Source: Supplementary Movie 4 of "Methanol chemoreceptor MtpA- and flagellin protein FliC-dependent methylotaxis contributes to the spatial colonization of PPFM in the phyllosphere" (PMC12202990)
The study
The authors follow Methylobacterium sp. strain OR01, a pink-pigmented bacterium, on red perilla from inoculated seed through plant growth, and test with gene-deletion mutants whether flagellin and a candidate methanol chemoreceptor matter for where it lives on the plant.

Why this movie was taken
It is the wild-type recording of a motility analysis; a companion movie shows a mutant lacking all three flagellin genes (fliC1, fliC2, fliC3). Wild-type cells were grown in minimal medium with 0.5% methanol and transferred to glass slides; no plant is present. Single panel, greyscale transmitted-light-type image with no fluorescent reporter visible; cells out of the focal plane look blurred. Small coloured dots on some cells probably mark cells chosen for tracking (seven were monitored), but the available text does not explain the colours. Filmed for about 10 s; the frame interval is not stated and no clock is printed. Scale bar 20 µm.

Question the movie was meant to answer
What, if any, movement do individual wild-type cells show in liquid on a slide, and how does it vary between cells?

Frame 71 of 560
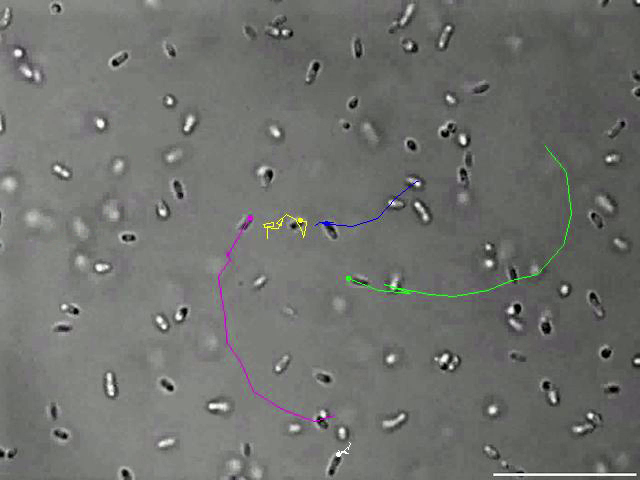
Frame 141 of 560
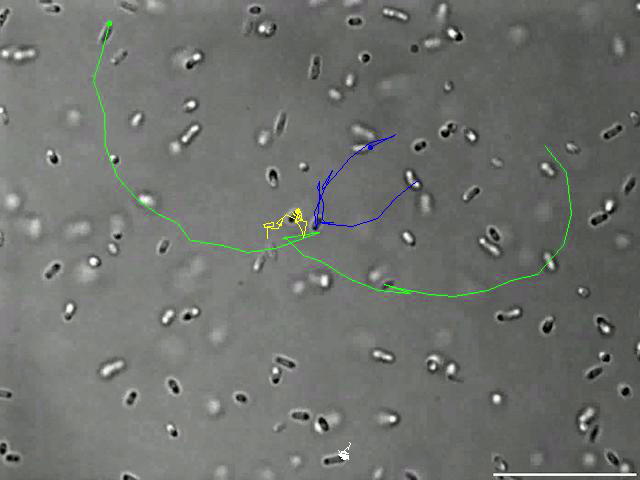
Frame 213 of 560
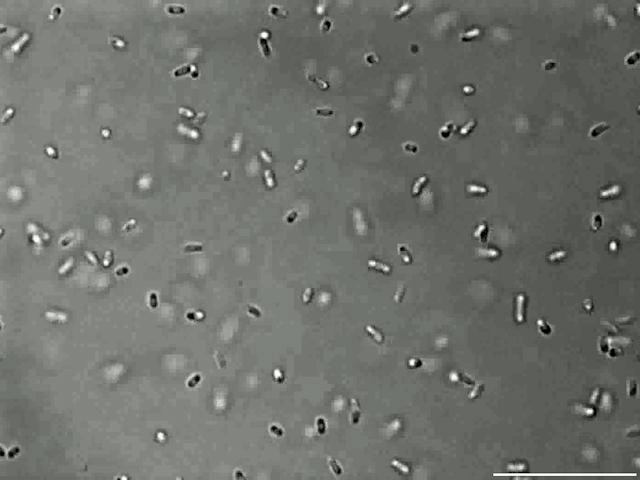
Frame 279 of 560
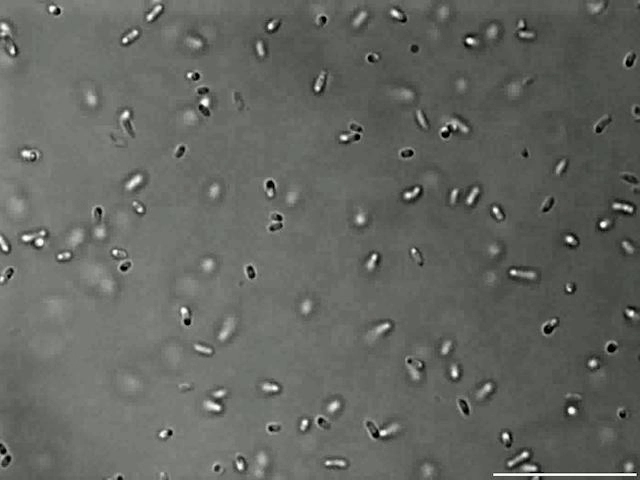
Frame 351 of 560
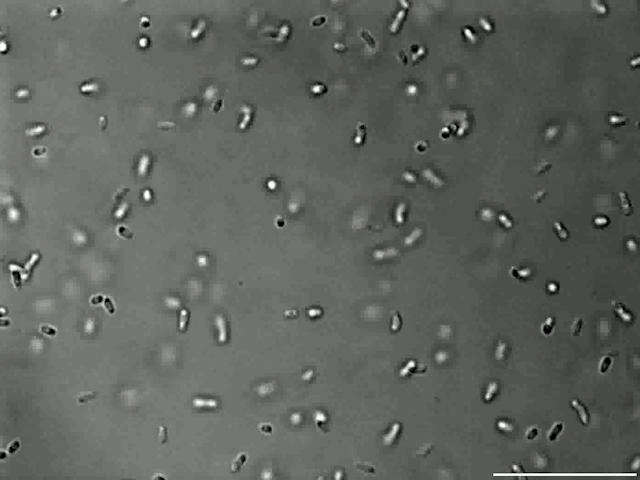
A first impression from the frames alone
Swimmers look like thin single rods, while wide, lobed cells mostly stay put. Frames: the runners that can be seen clearly are mostly slim, often dark or pale rods, whereas bright, waisted or two-lobed cells usually only drift or turn. Known: many Alphaproteobacteria couple flagellar motility to the cell cycle, for example through CtrA. Inference: in OR01 motility may be linked to cell-cycle stage or to storage-granule load, which would explain the variation among genetically identical cells. Focus changes dark and bright contrast, so only width, length and waist are useful, and these were not measured.

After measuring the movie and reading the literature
Swimmers look slimmer, mostly through focus and blur
In one movie, swimming bacteria tended to look like clean slim rods and still ones like bright lobed rods, but no consistent size difference was found, and focus changes plus motion blur probably account for most of the look.

Do swimming and non-swimming cells of one Methylobacterium strain have different bodies? This movie, one field of wild-type cells, cannot show it. Depth, exposure time, cell-cycle stage and storage granules were not recorded, so any cause is inferred.

The first reader's impression is partly right. In 120 shuffled crops scored with class hidden, clean slim rods were 28 runners and 12 still, lobed rods 7 runners and 17 still. Many cells break the rule.

Measurement does not turn this look into a consistent size difference. Tracking separates swimming well: 167 of 615 wild-type track pieces travel over 40 px in five distinct images, against 3 of 584 in the flagellin-less mutant. In contrast-matched pairs, runners' cores are slightly wider in dark cells (60 pairs) and slightly narrower in bright ones (92 pairs), while whole-cell width agrees within about 0.1 µm. An imposed 15% shrinkage is readily detected. Runners are not shorter, so they give no sign of being newborn.

Focus and blur explain more. Cells turn from bright to dark as they change depth (inferred), and 78 of 131 runner tracks change within six detections, against 41 of 268 still tracks, although some changes are track swaps. Runners' ends are softer than still cells' ends relative to their sides, as movement during exposure predicts. When still cells are blurred by 3 px along their axis at fixed positions, the lobed excess disappears in both contrast classes. The mutant, where nothing swims, also contains slim dark and lobed bright rods, so these forms do not require motility.

Some results cut against this reading. The blur does not remove the small core-width differences; their opposite signs suggest depth, which is unmeasured. A tilt index did not differ, so tilt remains only possible. Within bright crops the blind score still favours slim runners (11/7 versus 6/17). Dark still cells also have more measured waists (0.34 versus 0.23), again removed by the 3 px blur, while bright cells show no such difference. Track pieces are not unique cells, so p values are optimistic.

The paper uses the movie only to show that flagellin is needed for motility; Supplementary Fig. 4 has seven hand-drawn wild-type paths and no shape measurement. The nearest study opened reports waisted Salmonella that swim well; CtrA-pathway effects on swimming are known in Agrobacterium mutants. A link with cell cycle or granules in OR01 is untested, not disproved. Short exposures at known depth, following sibling cells, would be a fair test.

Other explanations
Cell-cycle stage (constricted cells swim less): about 12%. For: 7 runners/17 still among lobed crops; dark width-waist fraction 0.23 versus 0.34 in still cells (p=0.012). Against: 3 px blur removes it (0.25, p=0.45); bright width-waist shows no difference (0.23 versus 0.20, p=0.48); runners are not shorter (>2.6 µm: 19/83 versus 17/98 dark, 22/102 versus 33/200 bright). Needs a stage marker; not testable here.
Storage granules: about 5%. For: still bright cells have higher core contrast (0.85 versus 0.72). Against: contrast follows focus and blur, and no granule marker exists.
Damaged or unflagellated cells of ordinary size: about 13%. Explains why some cells stay put and predicts no shape link; not testable here. 46/61 long running tracks also contain a pause, inflated by swaps.

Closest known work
Nearest opened: PMC9325389 (passages): Salmonella 'doublets', waisted cells before division, swim, and straighter than singlets. Same question of waist and swimming; different species and opposite in that waisted cells are motile.
PMC3577659 (passages): Agrobacterium CtrA-pathway kinase mutants have altered division and swimming. A genetic link in a related class; not wild-type shape against speed.
PMC10613068 (passages): M. aquaticum 22A methylotaxis; 26 of 60 type strains swim; passages read do not relate shape to speed.
PMC12202990 (source, passages): motility present or absent only.
PMC4433202 (abstract only): CtrA in Sinorhizobium.
No Methylobacterium shape-versus-swimming paper appeared in the searches run. Left as new: nothing established.

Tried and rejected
Two first segmentations missed most dark haloed cells (diagnosed); replaced in a check. Tilt index: no difference, tilt demoted. Same-track fast-minus-slow shape: few tracks (7 dark, 18 bright) and mixed; width fell by 0.07 and 0.15 µm when fast, lobed fraction -0.05 and +0.01, not relied on. First blur control re-selected detections (42 to 93, 136 to 255); replaced by fixed-position blur. Larger blurs (5-8 px) overshoot the runners' edge softness and lobed loss, so only a small blur is supported.

